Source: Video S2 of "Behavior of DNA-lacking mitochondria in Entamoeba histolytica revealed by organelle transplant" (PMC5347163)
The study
The authors isolate mitosomes (mitochondria-related organelles without DNA) from Entamoeba histolytica expressing HA-tagged APSK, microinject them into recipient trophozoites of the same species, and follow the recipients and the transplanted organelles.

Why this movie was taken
It is the live follow-up of injected recipients. A trophozoite expressing Myc-tagged ATP sulfurylase (AS-Myc) was injected with APSK-HA mitosomes, moved to a glass-bottom dish of fresh medium, sealed and kept at 37 °C. The view is a single greyscale panel without fluorescence; the tags are epitopes stained only in fixed cells, so mitosomes are not marked here. The text says images were tiled and taken every 30 min. The supplement says recording began 40 min after microinjection, but the printed clock runs from about 10:00:01 to 33:59:59, apparently hours:minutes:seconds; its zero point is not stated. No scale is given, and no label identifies the injected cell.

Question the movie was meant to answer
How do trophozoites behave in culture over the hours after microinjection, and do they remain viable?

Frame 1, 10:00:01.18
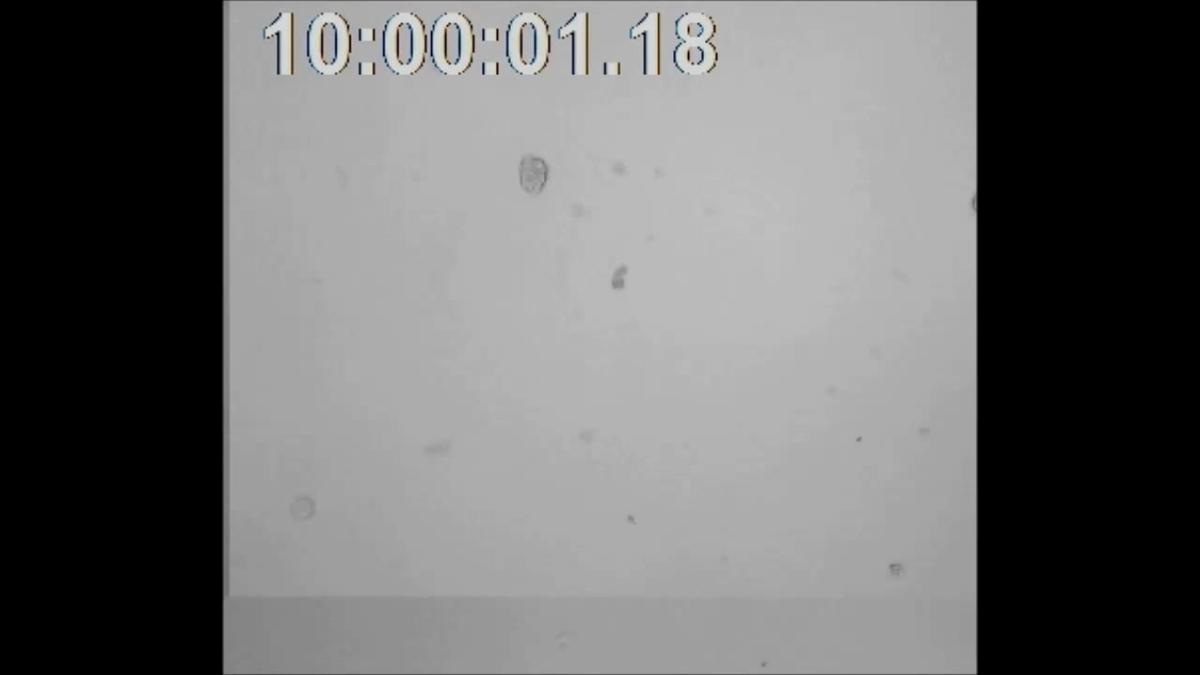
The system is the *Entamoeba histolytica* trophozoite, the motile, dividing stage of an anaerobic gut parasite. From other work, it crawls by actomyosin contraction, which drives cytoplasm into blunt pseudopods, and it feeds by endocytosis and phagocytosis. Its mitosomes have no DNA, so their proteins are nuclear-encoded and imported. Among these, AS and APSK act in sequence to activate sulfate, supplying sulfolipids needed for growth and encystation. The recipient must reseal its punctured membrane, restore its ion and water balance and tolerate foreign mitosomes; sealing the dish probably helps by limiting oxygen. The movie tests whether the cell then crawls and divides; the fate of the mitosomes cannot be read here.

At this point the culture is very sparse. One ovoid body with granular contents and a sharp boundary is the best candidate for an intact trophozoite, since a lysed cell would probably look pale and emptied. It shows no obvious pseudopod, so it may be rounded up, resting or between protrusions. Another dark body is cut off by the field edge. The smaller specks, a two-lobed particle and a faint ring could be debris, cell remnants or out-of-focus material. Intact shape suggests survival, but movement or division must confirm it, and nothing identifies the injected cell.

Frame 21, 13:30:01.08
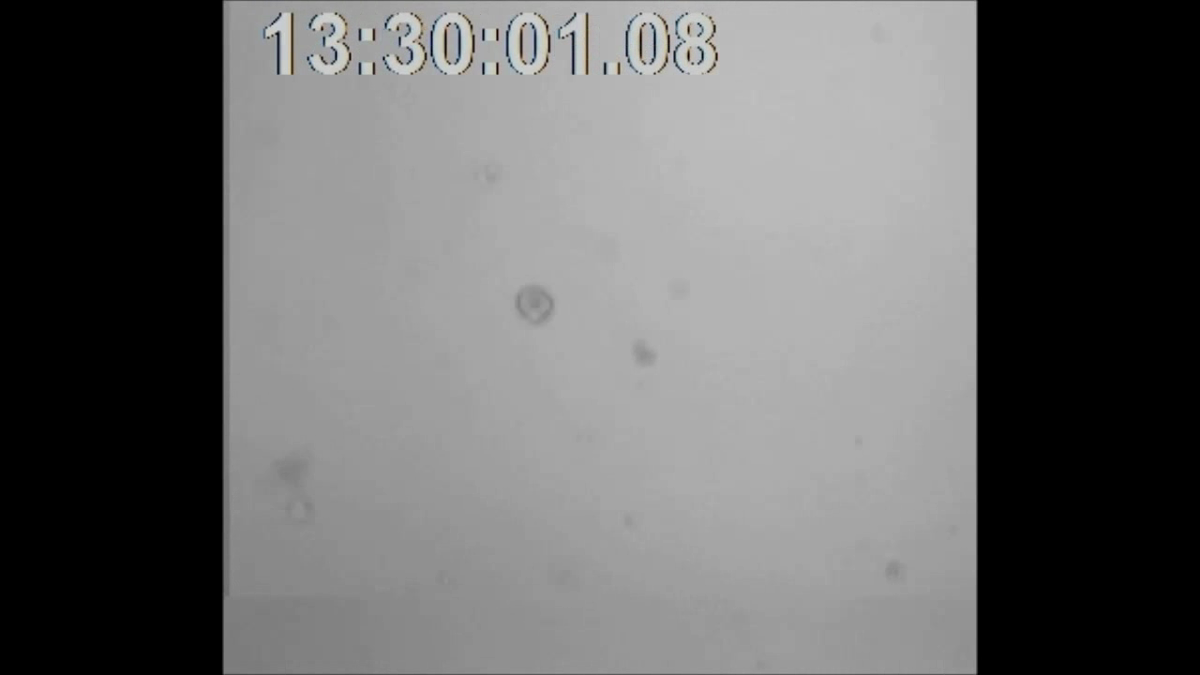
The best candidate trophozoite is probably detached or only weakly attached to the glass, and it is not clearly crawling. It shifts only about three to four body widths in 3.5 h, whereas attached *E. histolytica* in other work can crawl that far within minutes. The two-lobed particle drifts the same way, and a body that enters near 11:30 then keeps close pace with the cell, while the faint ring and some specks stay fixed, probably stuck to the glass. Slow medium flow therefore explains much of the movement; the cell's extra sideways shifts could be weak motility or uneven flow.

The cell becomes more angular, with a small bump near 11:00. It is round at 12:00, clearly oval at 12:30 and round again by 13:30. The bump and the brief lengthening could be protrusion and contraction of a live cortex, but a tumbling cell would look similar. Rounding fits lost adhesion or stress after handling, or preparation for division, but no division follows yet. The cell stays bounded, without evident lysis. Its ring and central spot cannot be assigned to a nucleus or vacuole, because focus shifted too.

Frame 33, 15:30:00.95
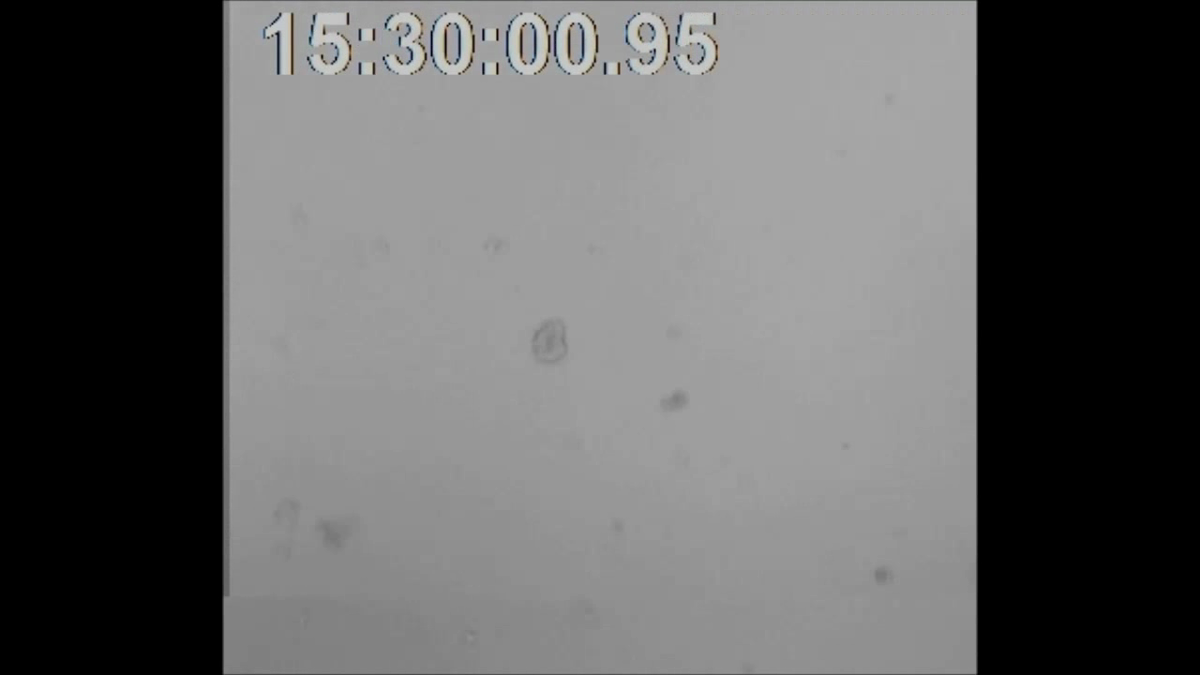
The candidate trophozoite remains a bounded body and changes shape repeatedly, but it neither clearly crawls nor divides. It goes from round to oval by 14:00, rounds up again by 14:30, then becomes longer on a different axis, with a shallow notch in one side by 15:30. In a live amoeba, actomyosin contraction and cytoplasmic flow into a blunt lobe could produce this. A passive cell tumbling or wrinkling could look similar, and the drifting two-lobed particle also turns.

The cell moves only about one body width in 2 h, in the general drift direction, while the two-lobed particle and other drifting bodies travel farther. This lag probably means some drag or weak adhesion near the glass, rather than directed migration. One dark body slides past the fixed ring, so their brief overlap is not evidence of engulfment or fission.

The pale slits inside could be vacuoles, folds or focus effects. The persisting boundary argues against gross lysis, but viability remains unproven.

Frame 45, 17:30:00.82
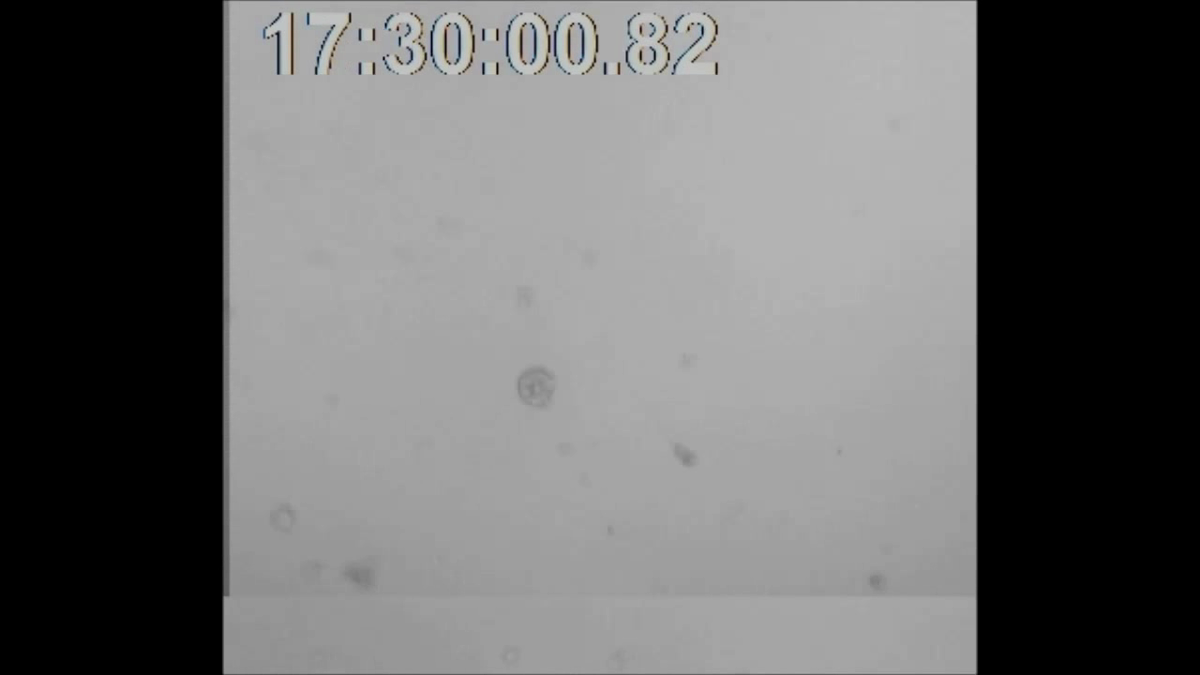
The candidate trophozoite stays whole and keeps reshaping, and it now gives somewhat better evidence of moving independently of the medium. Between 16:00 and 16:30 it shifts about half a body width sideways, opposite to the sideways drift of its neighbours, and does not return there by 17:30. Weak, intermittent pseudopod activity or a brief hold on the glass could do this. Rolling or a local eddy remains possible, because over the full 2 h the cell moves only about 1.3 body widths, mostly along the shared drift, and no distinct pseudopod is visible.

The cell rounds by 16:00, becomes oval at 16:30 and angular at 17:00, then rounds again. Repeated contraction and relaxation of the actomyosin cortex would fit, but the two-lobed particle also turns, so tumbling could contribute.

At 17:30 the granular interior and sharp margin again argue against gross lysis. No cleavage furrow or second daughter appears, so rounding has not led to division.

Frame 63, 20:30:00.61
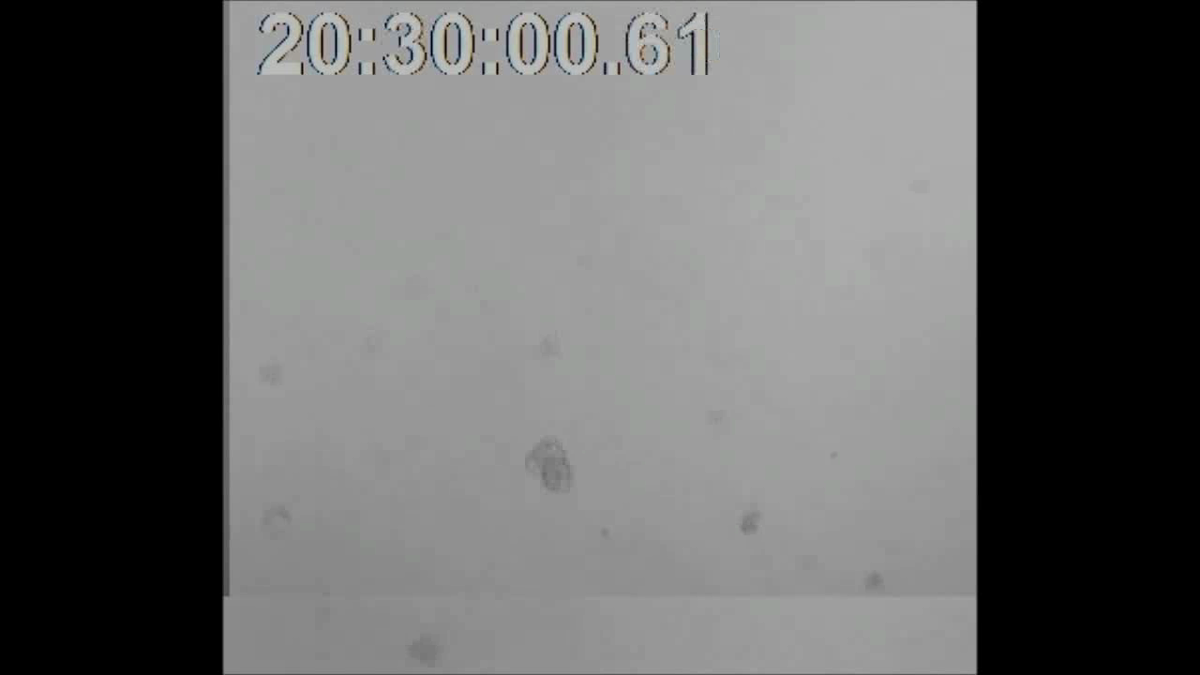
The candidate trophozoite may now be dividing: a single body becomes two lobes with no second cell approaching it. It lengthens by 18:00, stays oval to 19:00 and is rounder by 19:30, when it is still one cell with a granular centre. By 20:00 a cleft separates two unequal lobes, and at 20:30 the lobes remain joined or overlapping, one darker than the other, along a turned axis. An actomyosin furrow pinching the cell could produce this, and from other work *Entamoeba* daughters stay linked by a bridge that breaks as they pull apart. In well-attached cells that took about five minutes [PMC4726151], so still being joined after half an hour would be slow, perhaps because a weakly attached cell gets little traction. A large pseudopod, a bleb or deep folding could look similar. Separation would decide it, and nuclear division is not visible here.

The cell mostly drifts with its neighbours, about two body widths in 3 h, but from 18:30 to 20:00 it shifts about half a body width against their sideways drift. That modestly supports weak motility or adhesion. The bounded, granular lobes argue against gross lysis.

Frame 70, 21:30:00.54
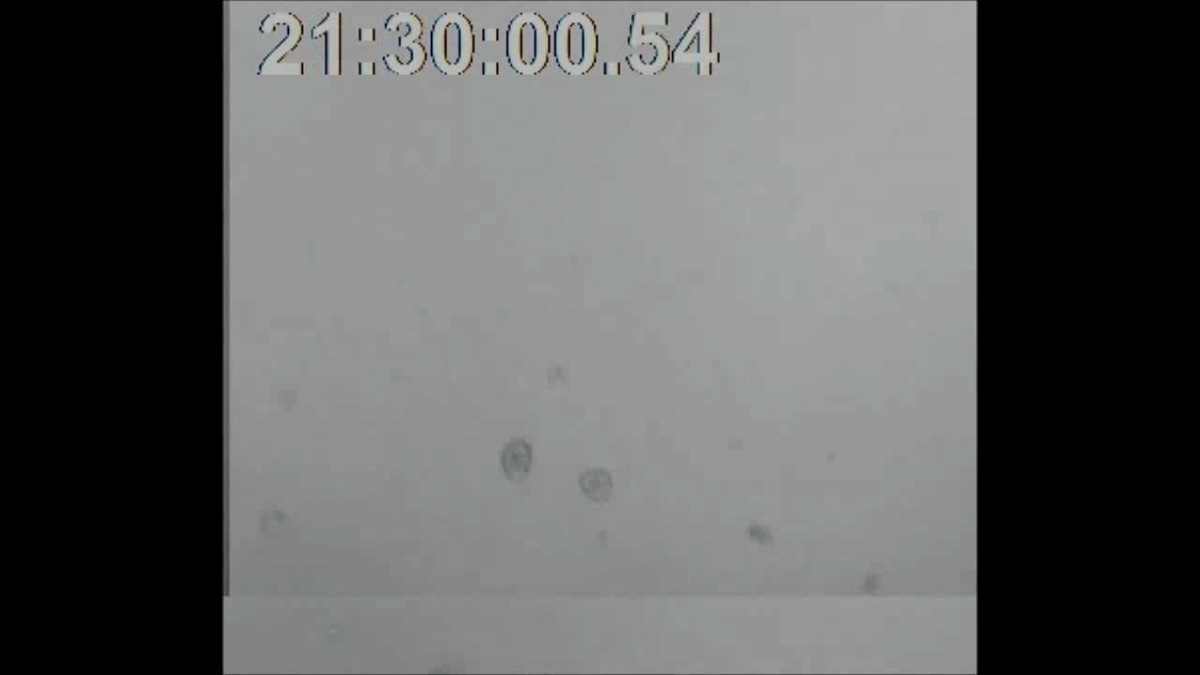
The trophozoite has very probably completed division, which turns the earlier "may be dividing" into the best reading. At 21:00 its two lobes are still joined across a dark cleft, at least an hour after the cleft was first seen; by 21:30 they are two separate, sharply bounded, granular bodies, each smaller than the joined pair. A temporary bleb or pseudopod no longer fits, and no third cell comes near. Adhering cells coming apart is unlikely, since one rounded body preceded the lobes. The daughters are unequal: one covers about 1.3 times the area of the other. Unequal fission is known in *E. histolytica*, where cytokinesis is only loosely tied to the nuclear cycle [PMC2659751].

The daughters end up about two body widths apart, centre to centre. One moves roughly along the shared drift, while the other travels well over one body width against it. This is the strongest evidence so far for active movement, although no pseudopod is resolved. In other work, *Entamoeba* daughters often break their last bridge by pulling apart; that probably happened here, between frames.

Each daughter's central spot could be a nucleus, but this is unproven. Division supports viability, though mitosome inheritance and the cell's injection history remain unseen.

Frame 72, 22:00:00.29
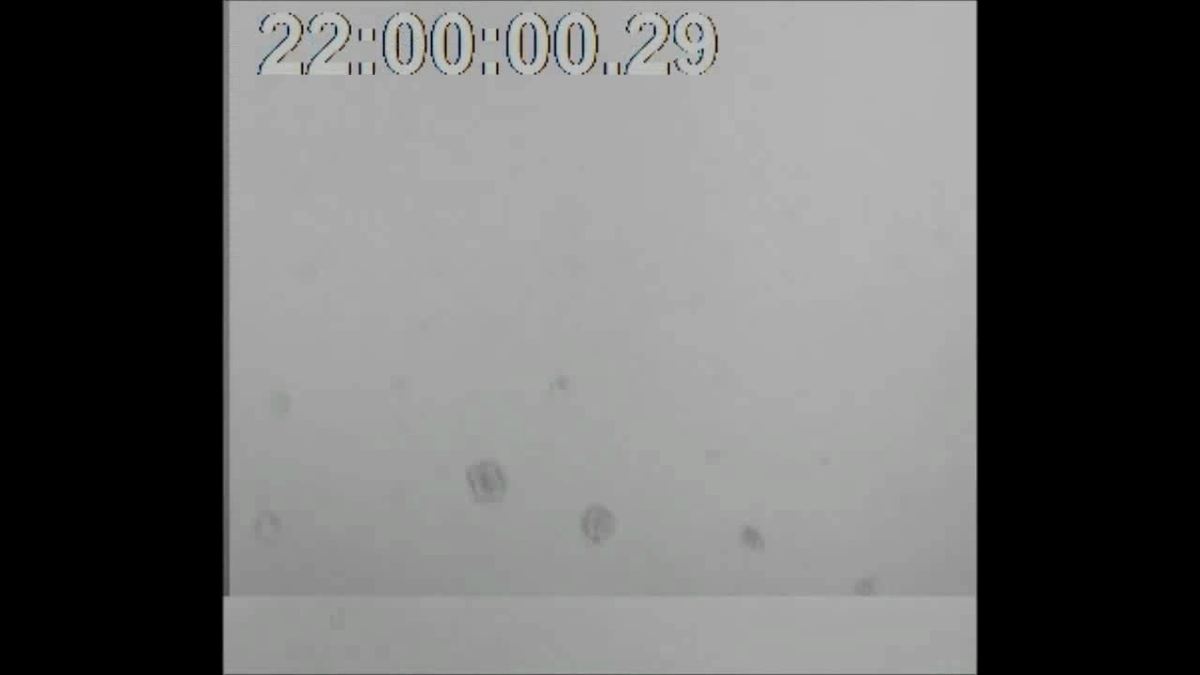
The two daughter trophozoites are still moving apart, which strengthens the case for completed division and active motility. In 30 min each travels roughly one body width, along diverging paths, and the distance between them grows from a little over two to more than three body widths. The neighbouring particles and the faint ring make only a small, mostly common shift, so medium flow or field movement explains little of this displacement. Intermittent actomyosin-driven crawling with a hold on the glass is the likely cause, although no pseudopod is resolved and the net speed is low.

Both cells keep bounded, granular interiors, as expected of live daughters. One changes from a narrow oval to a broader, rounder outline, which could be cortical relaxation or spreading after cytokinesis, though turning or softer focus could contribute. The other now covers the position of a small speck; this may be simple overlap, and uptake is not shown.

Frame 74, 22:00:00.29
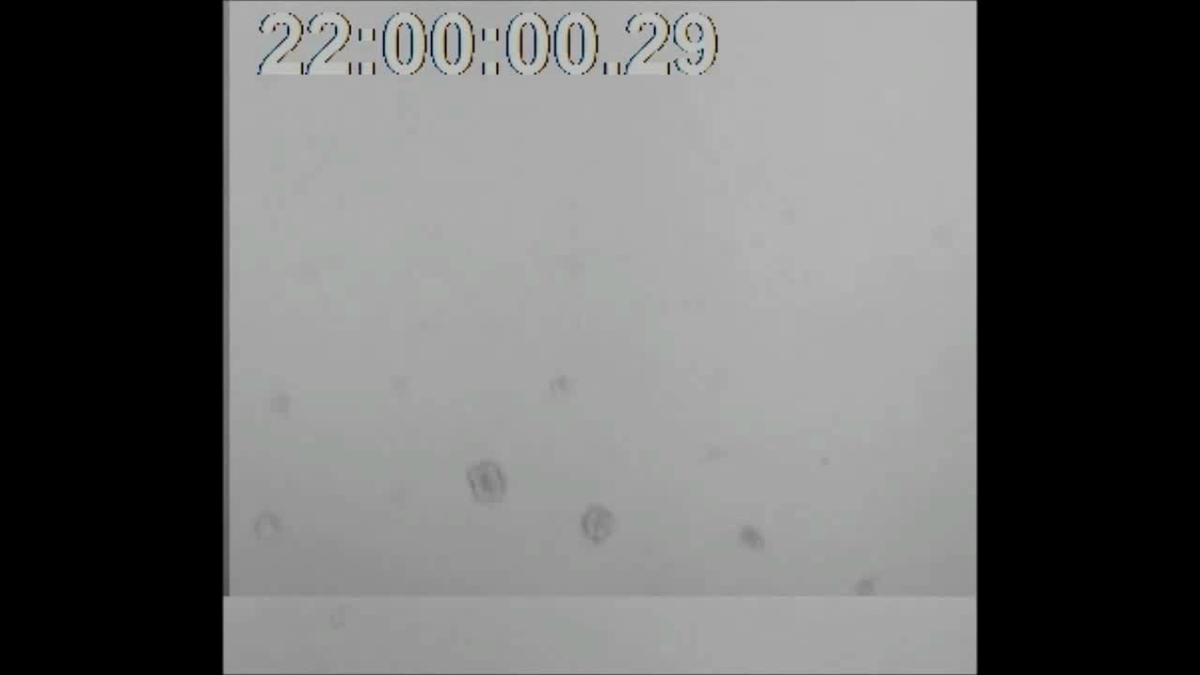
The two daughter trophozoites show no visible change. The printed clock still reads 22:00:00.29, so this is the same time point held on screen rather than a new observation. Both cells keep their position, spacing and outline, as do the neighbouring bodies and the faint ring. This stillness therefore does not mean that the daughters have stopped crawling, and it adds nothing to the evidence for motility or survival.

The cell margins and inner rims look slightly crisper although no time has passed, so this is a rendering effect and not cortical tightening or a change inside the cells. It also weakens any reading of the fine interior detail: the central spot in each daughter could be a nucleus, a vacuole or an optical fringe. Division remains the best explanation for the pair, and the next time point must show whether they keep separating.

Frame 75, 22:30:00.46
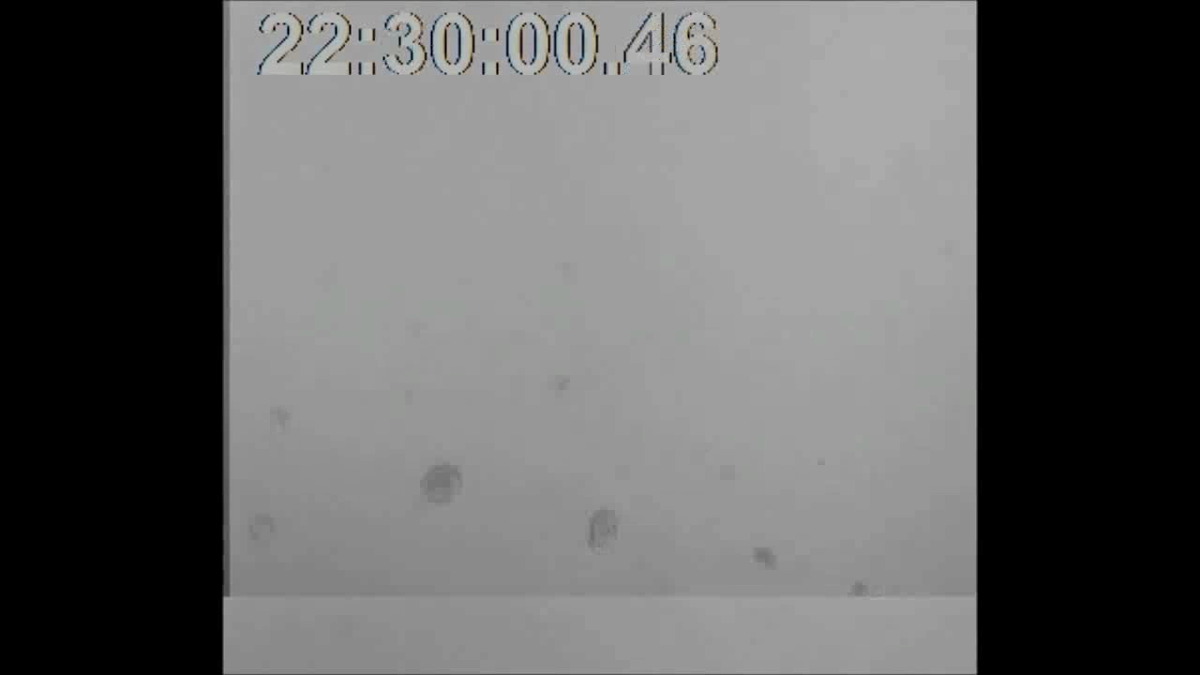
The two daughter trophozoites keep separating, but now unequally, which favours independent motility over passive drift. One travels just over one body width in 30 min, while its sister shifts only a small fraction of a width, so the gap widens from about three to four body widths. Suspended particles drift a shorter distance in a different direction, and several specks probably stuck to the glass barely move. Medium flow therefore cannot easily carry the first cell along its path. Actomyosin-driven crawling is the likely cause, although no pseudopod is resolved and the 30 min gap hides the route.

The near-stationary sister resists the drift around it, probably through weak adhesion. It narrows from a rounded to an elongated outline, which could be cortical contraction or early polarization, or simply turning. The travelling cell looks rounder and darker, and its inner rim has faded; a focus change could explain this, so it does not show internal reorganization. Both stay bounded, with no sign of lysis about an hour after separation was first seen.

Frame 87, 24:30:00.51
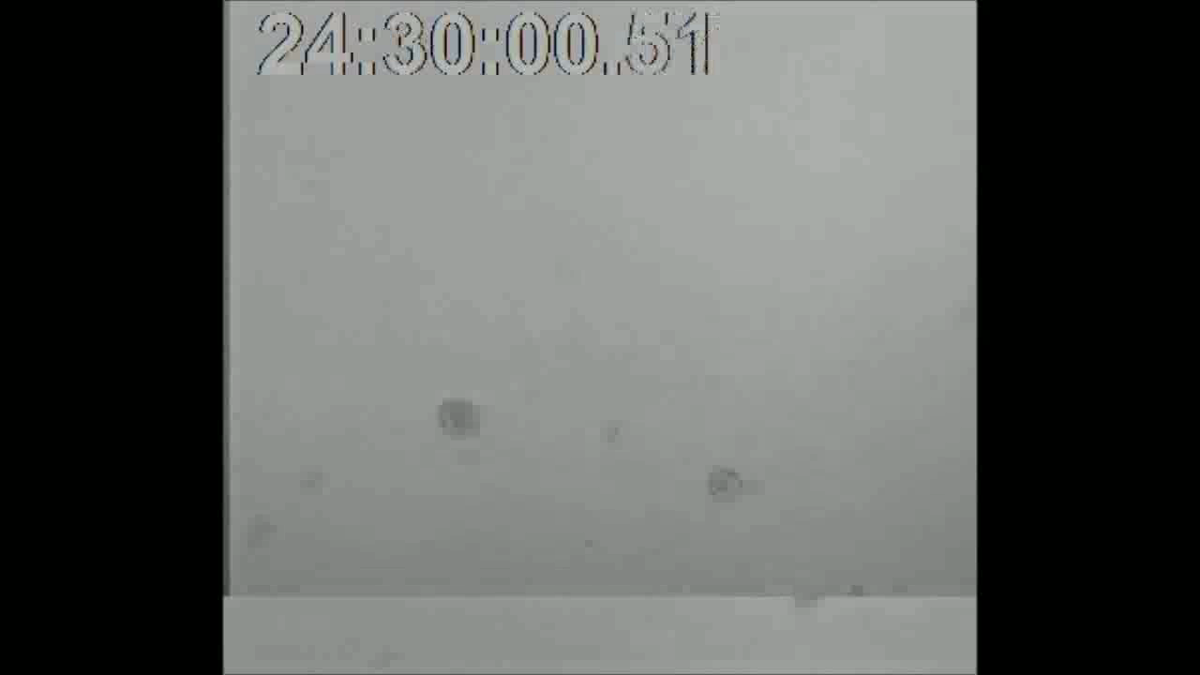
The sister trophozoites now appear to crawl intermittently and independently. The sister that was nearly stationary before 22:30 moves more than one body width by 23:00 and about three by 24:30, so the earlier pause was temporary. The other cell, which led before, nets less than two widths. The gap between them grows from about four to seven widths. Both gain ground against part of the shared particle drift while the ring and a stuck speck stay in place, so field movement is not the cause. Actomyosin-driven crawling with changing adhesion is the likely explanation; a different current at the cells' height remains possible.

The slower cell elongates by 23:30, lies long on a roughly perpendicular axis at 24:00 with little net travel, then rounds up. This could be repolarization, or tumbling, since no pseudopod is resolved.

By 24:30 the faster cell touches or overlaps a drifting speck; uptake is not shown. Both cells stay bounded about three hours after separation, supporting viability, and neither has divided again.

